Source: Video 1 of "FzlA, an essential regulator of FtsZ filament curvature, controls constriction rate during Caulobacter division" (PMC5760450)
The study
The authors work on cell division in the bacterium Caulobacter crescentus. They ask what FzlA, a protein that binds the tubulin-like division protein FtsZ, does in division, by comparing wild-type cells with strains carrying point mutations in fzlA.

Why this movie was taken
It is the wild-type (strain NA1000) reference in a set of four movies; the other three show fzlA mutant strains. Cells were synchronized, and the isolated swarmer cells were placed on a 1% agarose pad made with PYE medium. Single panel, phase contrast, 100x oil objective: cells look dark on a grey background, and there is no fluorescent marker. One image every 5 min, played at 8 frames per second (2400x speed). The file has 55 frames; the methods give 3 h of imaging, which does not match 55 frames at 5 min, so the total duration is unsure. No clock or scale bar is visible in the frames seen.

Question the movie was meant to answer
How do the length, width and shape of individual wild-type cells change over time as they grow and divide, and with what timing?

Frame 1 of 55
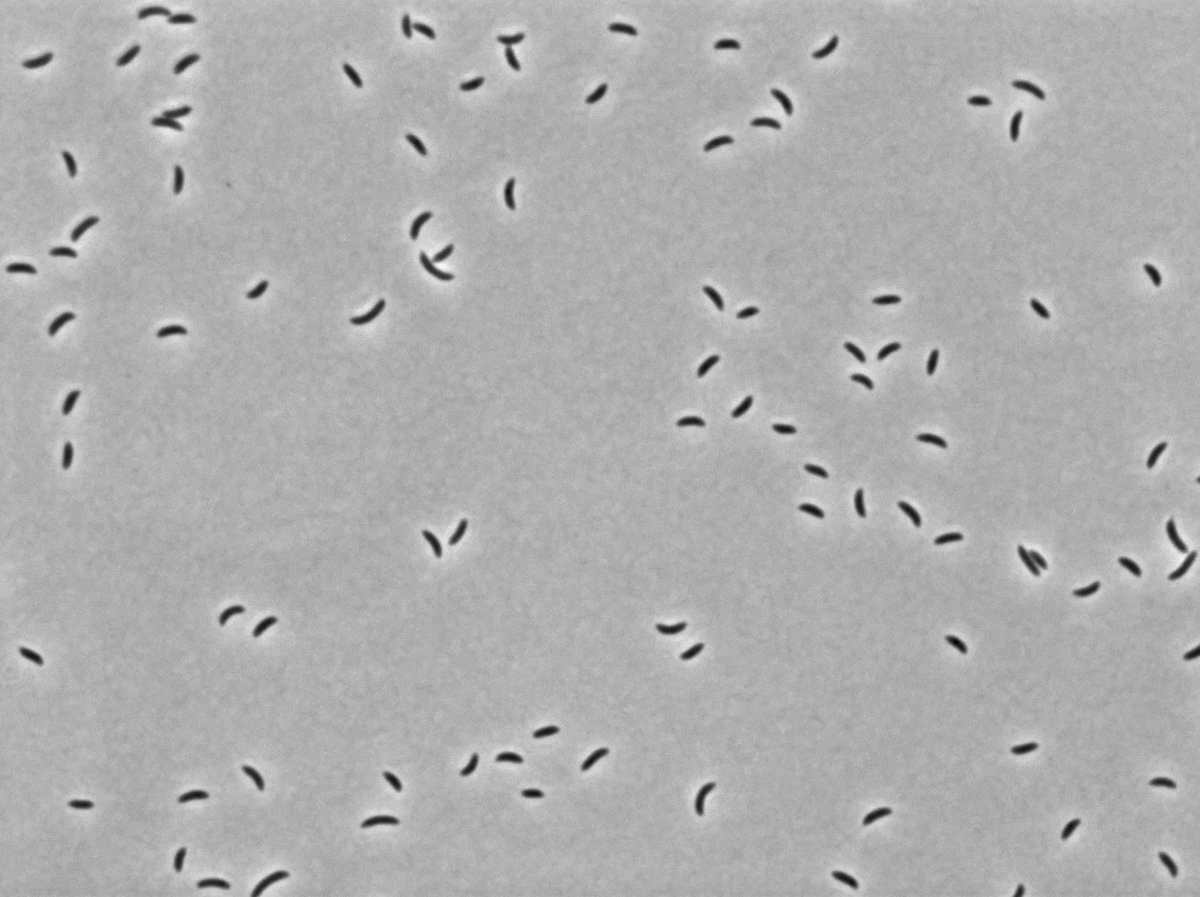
These are newly isolated swarmer cells of *Caulobacter crescentus*, the motile daughters of an asymmetric division, settled on nutrient agar and about to start a cell cycle almost together. Most are short, smoothly curved rods with no visible waist, as expected of G1 cells that have yet to replicate their chromosome or begin constricting. A few are clearly longer, so the population probably includes some cells that are further along or were larger at birth.

From other work, a swarmer sheds its flagellum, builds a stalk at the same pole and starts replication as CtrA is cleared. Its curvature comes from crescentin, a filament along the inner curve. The wall first elongates by dispersed insertion; FtsZ then gathers near midcell, slightly toward the new pole, and directs wall synthesis there, first lengthening the cell and later pinching it. FzlA binds FtsZ and is needed for constriction. Division yields a longer stalked cell, which can re-enter the cycle at once, and a shorter swarmer, which must differentiate first.

With no marker, phase contrast reports only cell outlines, so flagella, stalks and FtsZ cannot be followed here. Length, width and waist shape over time will give the wild-type pace of elongation and constriction against which the fzlA mutants are judged.

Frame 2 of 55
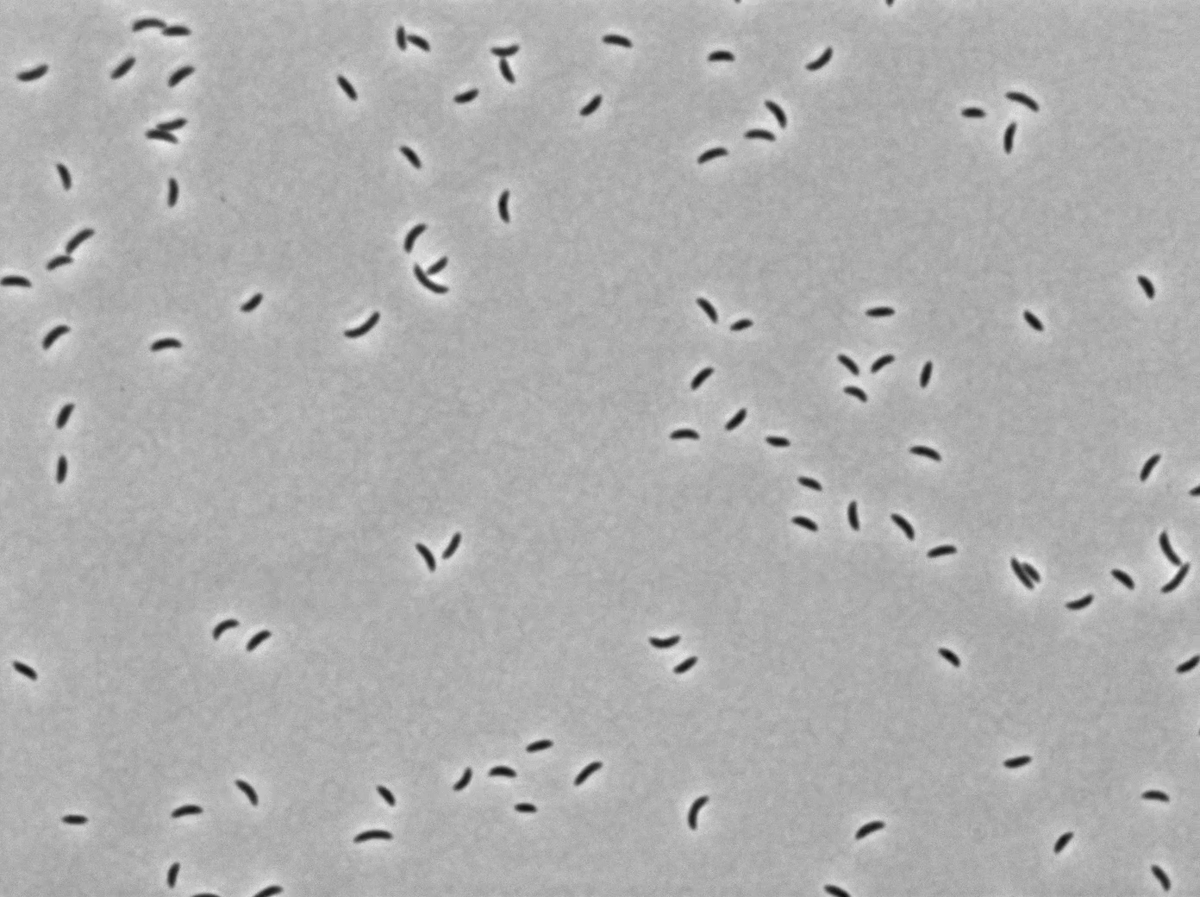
The swarmers are still in early G1, and over these 5 minutes they show no measurable change in length, width or curvature, no waist and no division. That fits their growth rate: in other work, *Caulobacter* in rich PYE medium roughly doubles its mass in about 90 minutes, so one interval should add only about 4 to 5% to a cell's length, too little to separate from the blur of its outline. Cells are probably inserting new wall along their sides already, but this pair of frames cannot show it.

The swarmers are not swimming: nearly all moved together by the same amount, which is field drift, and they kept their spacing and orientation. One small cell beside a longer neighbour did swivel in place. Its flagellum may still be turning while the agar holds the body, or it may simply be settling into the pad; phase contrast cannot tell these apart.

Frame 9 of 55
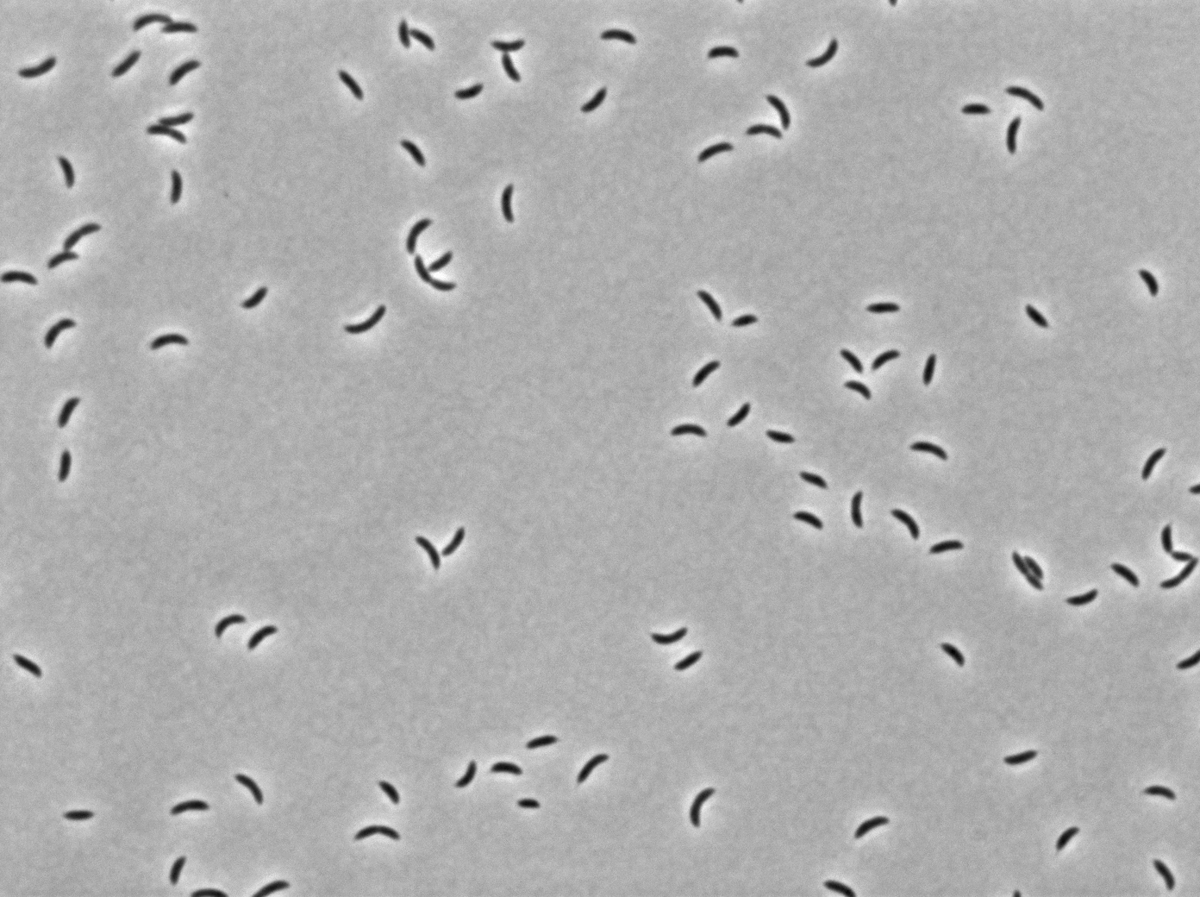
The swarmers are now elongating: over about 35 minutes nearly every cell lengthens by 15 to 23%, typically 19%, while its width stays the same, so new wall is going into length rather than girth. The shortest cells grow almost as much as the rest; a single very small cell is the exception, with no measurable change. This pace is below the roughly 30% expected from a 90-minute doubling. Swarmers in PYE are known to slow their growth during G1 and speed up afterwards, on 1% agarose too [PMC11474046], so this is probably G1 itself, though adaptation to the pad could add to it. In other work, this is about when swarmers become stalked cells, start replication and gather FtsZ near midcell, but none of that is visible here. Most cells still show no waist.

One of the longer cells, lying against a neighbour, is ahead: it gains a waist, bends sharply there, and by the end two segments meet at an angle. It has probably just divided, or is joined by a last thin bridge. Another long cell, in the arc-shaped cluster, also has a waist. Both support the earlier guess that the longest cells began further along in the cycle, so their timing should not be read as that of true swarmers.

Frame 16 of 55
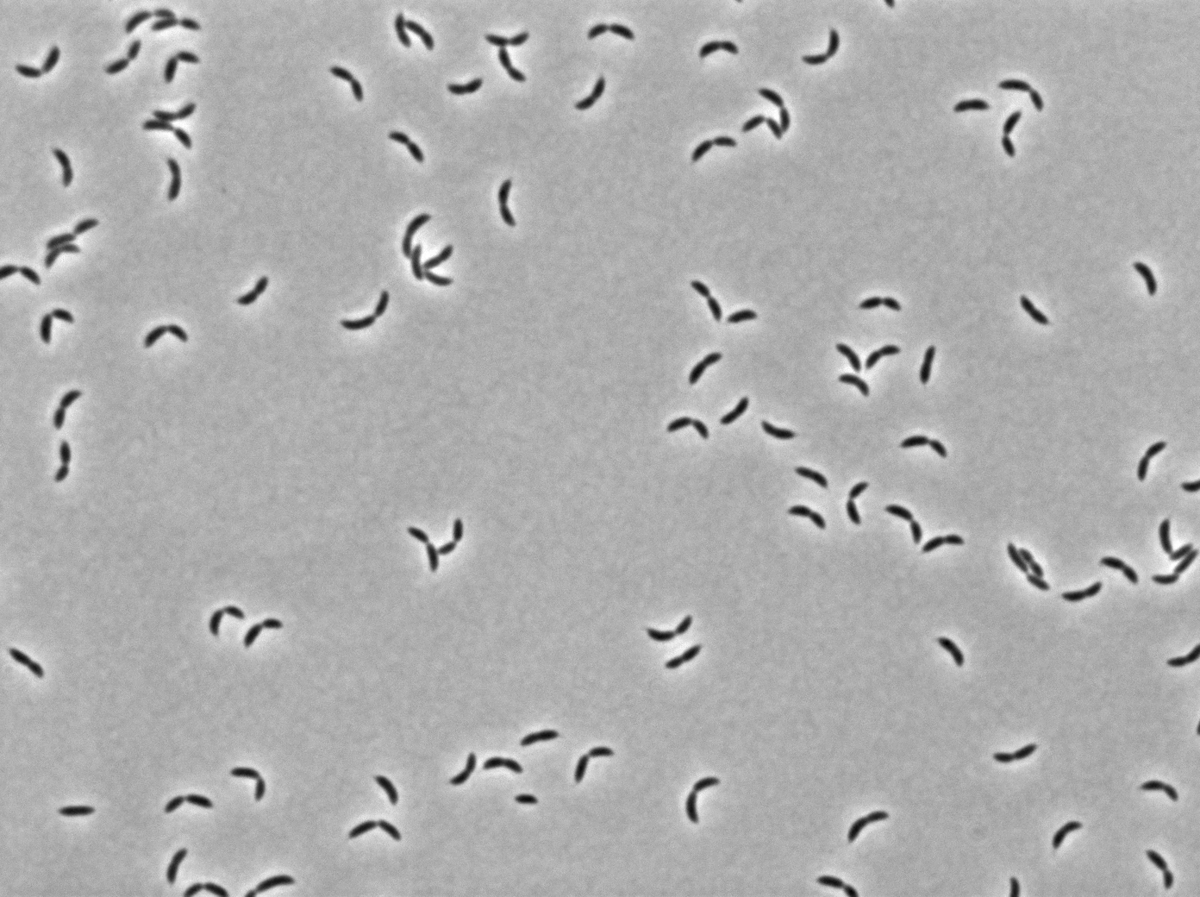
The population has moved from elongation into constriction: over about 35 minutes most cells form a waist, and many end as two lobes joined at a narrow, pale neck or just separated. Waists are clear in the longer cells by mid-interval and spread to most others by the end; the shorter cells have lengthened but are only starting to pinch, and the one very small cell has done neither. Cells lengthen by about another 30% without widening, faster than in the previous 35 minutes and now close to a 90-minute doubling. That acceleration fits swarmers leaving G1, after which their growth is known to speed up [PMC11474046]. The envelope narrows only at the division site, where FtsZ, with FzlA bound, is probably directing inward wall synthesis that shapes the new poles.

Several waists lie off-centre, giving unequal lobes, as expected for a longer stalked and a shorter swarmer daughter, though pole identity is not visible. Many cells fold at the waist, probably because the thin neck acts as a hinge as the lobes grow against the agar. A sharp bend alone therefore does not prove separation. The waisted cell in the arc cluster has now split.

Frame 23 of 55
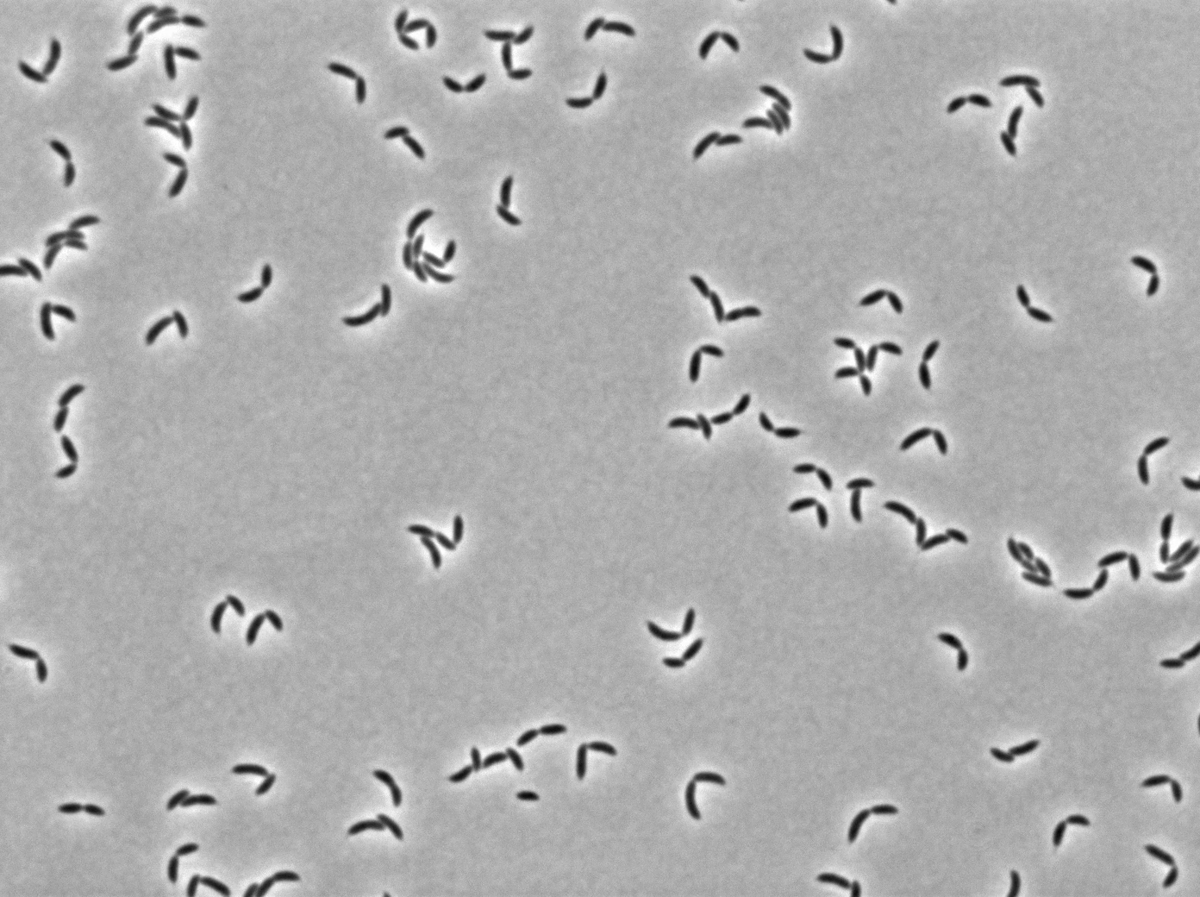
The population is completing its first division: over about 35 minutes nearly all cells become two lobes, and many pairs have clearly separated. Some daughters now lie across a sister's pole in a T or slide alongside it, which needs a severed neck, unlike folding alone. The agar and continuing lobe growth probably push them past each other.

Late cells show the pace best: nearly straight rods gain a waist, then bend sharply at it within about 15 to 25 minutes, though shallow early constriction would escape phase contrast. Their lobes taper toward the narrowing neck, consistent with FtsZ- and FzlA-dependent wall synthesis building two new poles. Many pairs remain unequal, though no stalk identifies the stalked daughter.

Most cells that lagged at frame 16 have now constricted, so they were delayed rather than unable to divide; one very small cell remains short and unpinched, perhaps growing poorly. Most daughters show no second waist yet.

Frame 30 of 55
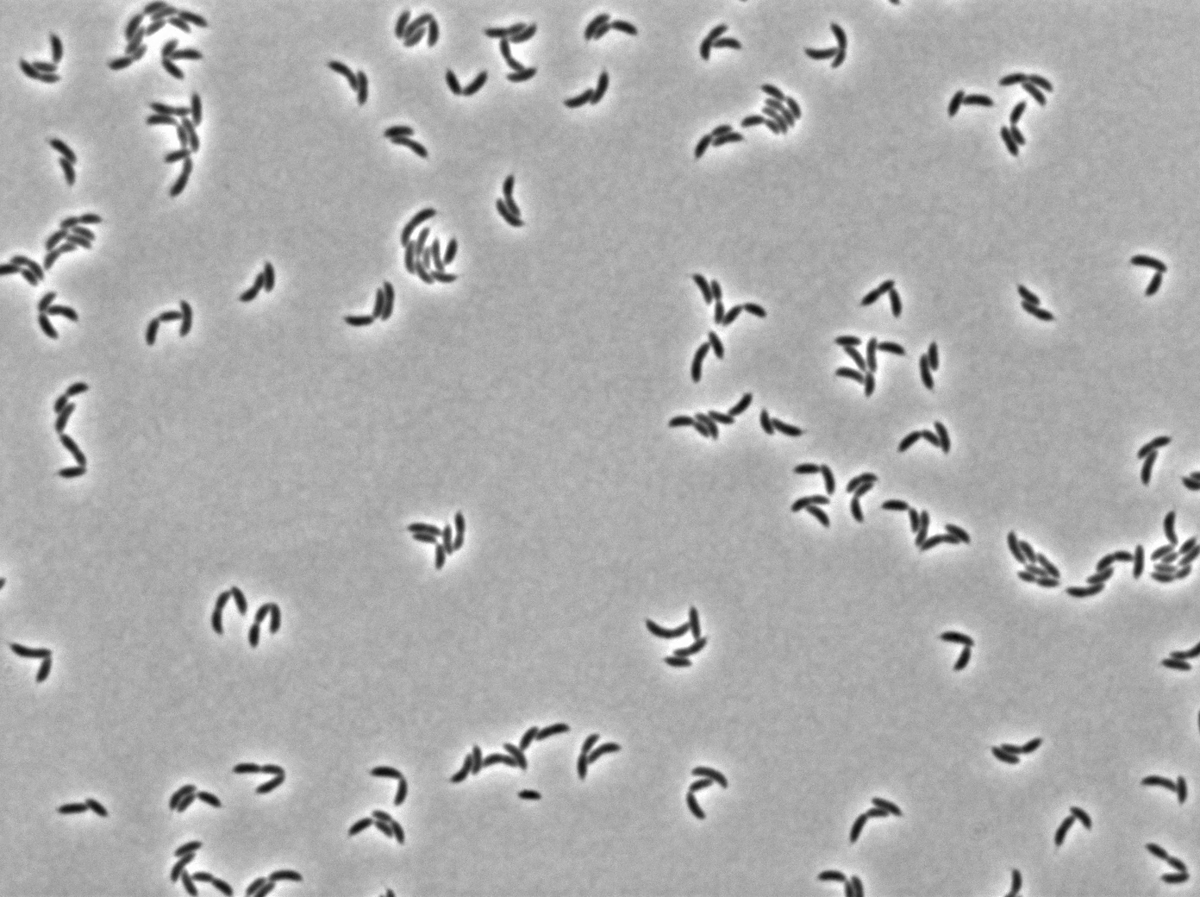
The first division is finishing and a second round has begun, with sisters out of step. Early in the interval many daughters part and slide side by side. One pair goes from an end-to-end bend to partly overlapping within a single 5-minute step, suggesting that its last envelope link gave way suddenly and released stored bending stress.

Later, several pairs become groups of three: one daughter has lengthened, folded at a new waist or split, while its sister is still a single rod. In the isolated families where a second waist can be seen, the daughter that pinches first is almost always the larger of the two, typically by about 20% in outline area. It is probably the stalked daughter, which in other work replicates at or soon after birth, while the smaller swarmer sister must first clear CtrA and grows more slowly during G1 [PMC11474046]. Phase contrast shows no stalks to confirm this. The second constriction comes roughly 70 minutes after the first became widespread, shorter than a full swarmer cycle.

Dividing cells keep a similar width, so growth is still mainly lengthwise. The very small cell barely grows and remains unpinched.

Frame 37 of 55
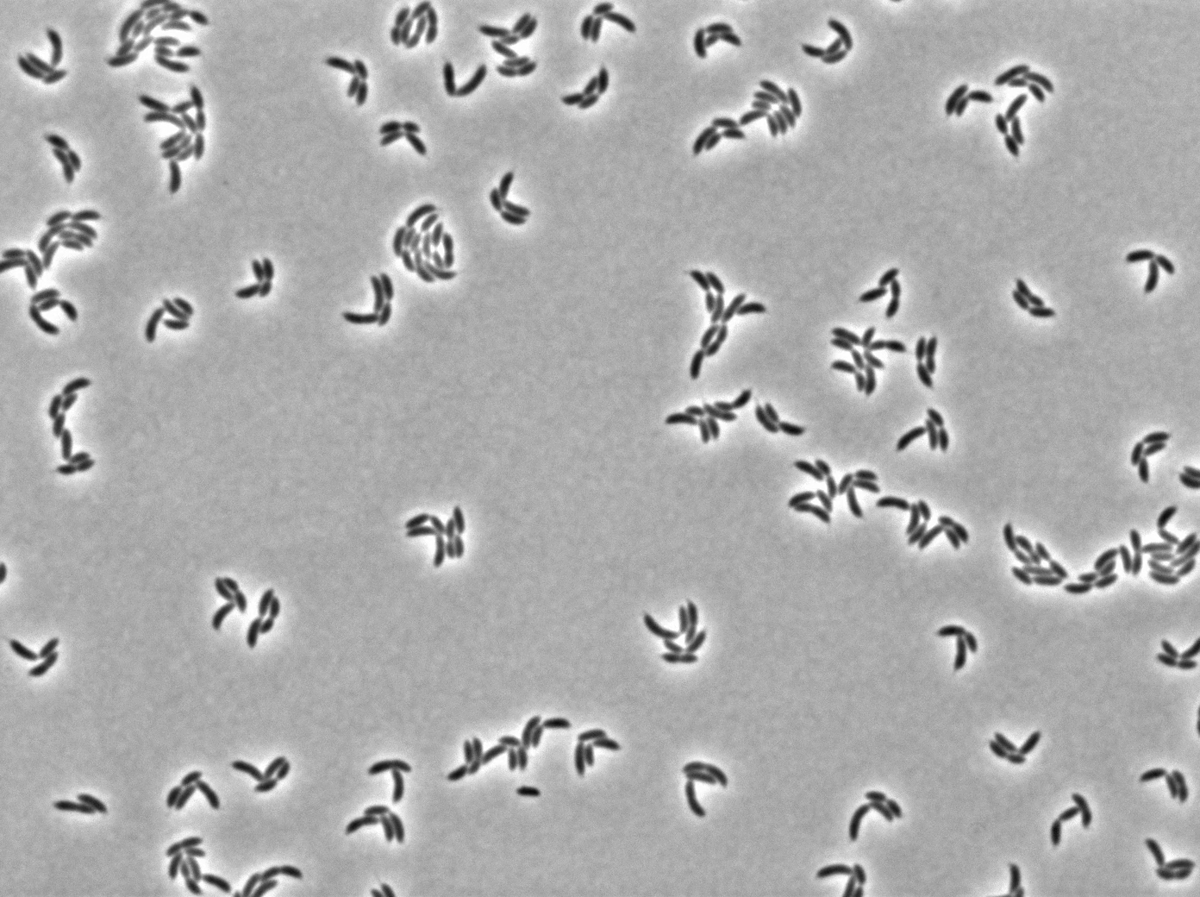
The second division round sweeps through the population: of 23 isolated families that each began as one cell, about two thirds hold four cells by the end, and nearly all the rest hold three. In the three-cell families the larger, first-dividing daughter has split while its sister is still one lengthening rod or shows only a waist. The sisters are late rather than arrested, since many pinch about 20 to 40 minutes after the first daughter did. The late sister is usually the smaller, so it is probably the swarmer-born one, spending extra time in G1 before replicating and assembling its FtsZ ring, though no stalk or flagellum confirms this. Only one isolated pair still has no completed second division, so the initial synchrony is eroding.

Not every long cell is a laggard: in several four-cell families the longest cell is the larger product of the second division, already elongating again.

Constriction is gradual, but the final rearrangement is fast. In the chain of cells, one long daughter goes from a nearly straight rod to two lobes, one flush against its neighbour, within about 10 minutes, again suggesting release of bending stress as the neck fails.

Newborns stay beside their relatives, packing into nested arcs as the agar confines them. Width stays steady, and the very small cell remains unpinched.

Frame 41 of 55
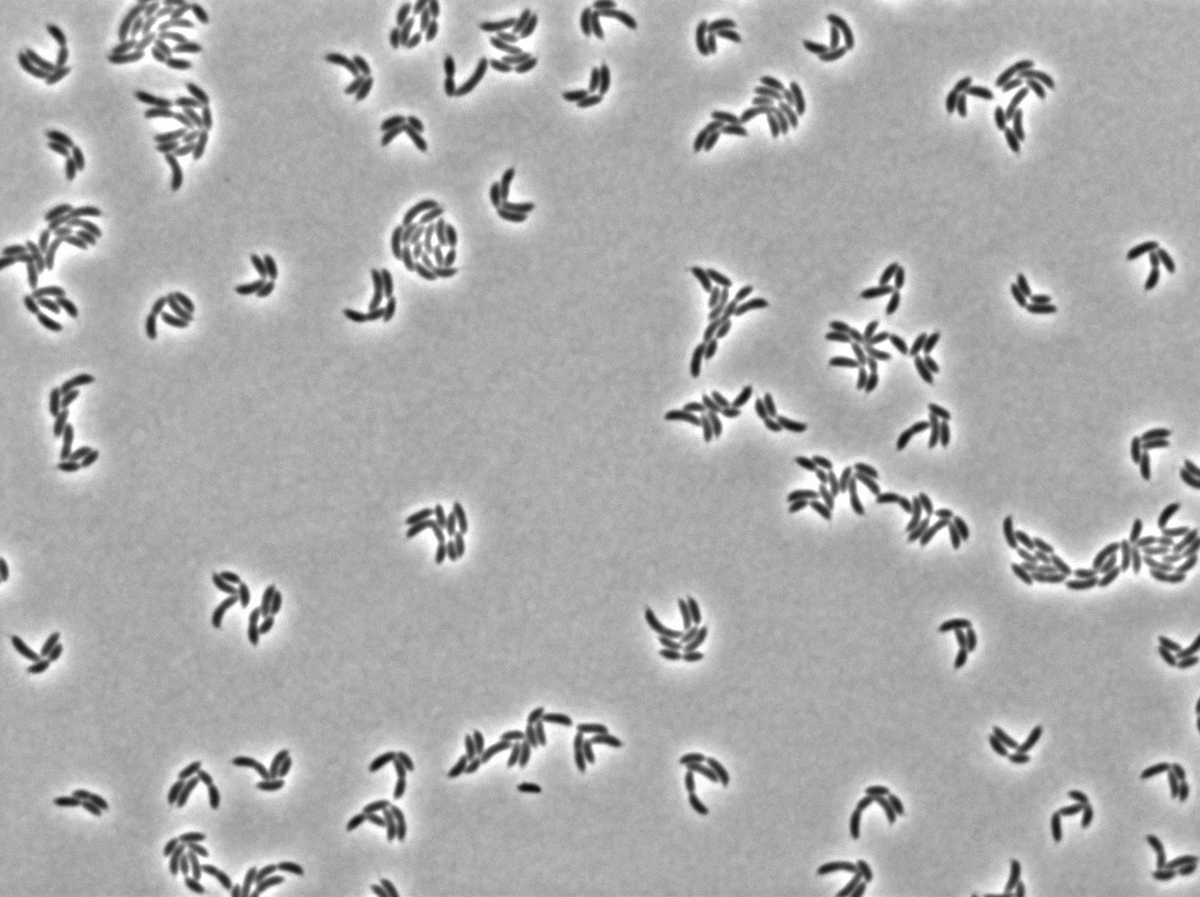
The late sisters finish the second round while the fastest cells begin a third. Over about 20 minutes the families that lagged at three cells pinch and reach four, and in the rosette-like family an outer rod with a faint waist bends into two distinct lobes within about 10 minutes; its tip then reaches the neighbouring family. That neighbour opens from two nearly parallel rows of cells into a splayed cross, its lobes hinging at the constrictions. By the end every isolated family that began as one growing cell has at least four cells or lobes, so the lag between sisters was delay rather than arrest, probably the swarmer-born daughters' extra G1, although their poles remain unidentified.

In at least five isolated families the longest cell, itself a product of the second division, gains a new waist. It descends each time from the larger daughter, roughly 65 to 70 minutes after the previous waist in the same lineage, as expected of stalked cells that skip most of G1. Other long rods without a waist are mostly also cells growing towards this third division.

In a small isolated family, one daughter swings away from the side-by-side stack over about 10 minutes, probably pushed by elongation of its relatives, or freed as a neck gives way. Cells keep a similar width. The very small cell remains short and unpinched.

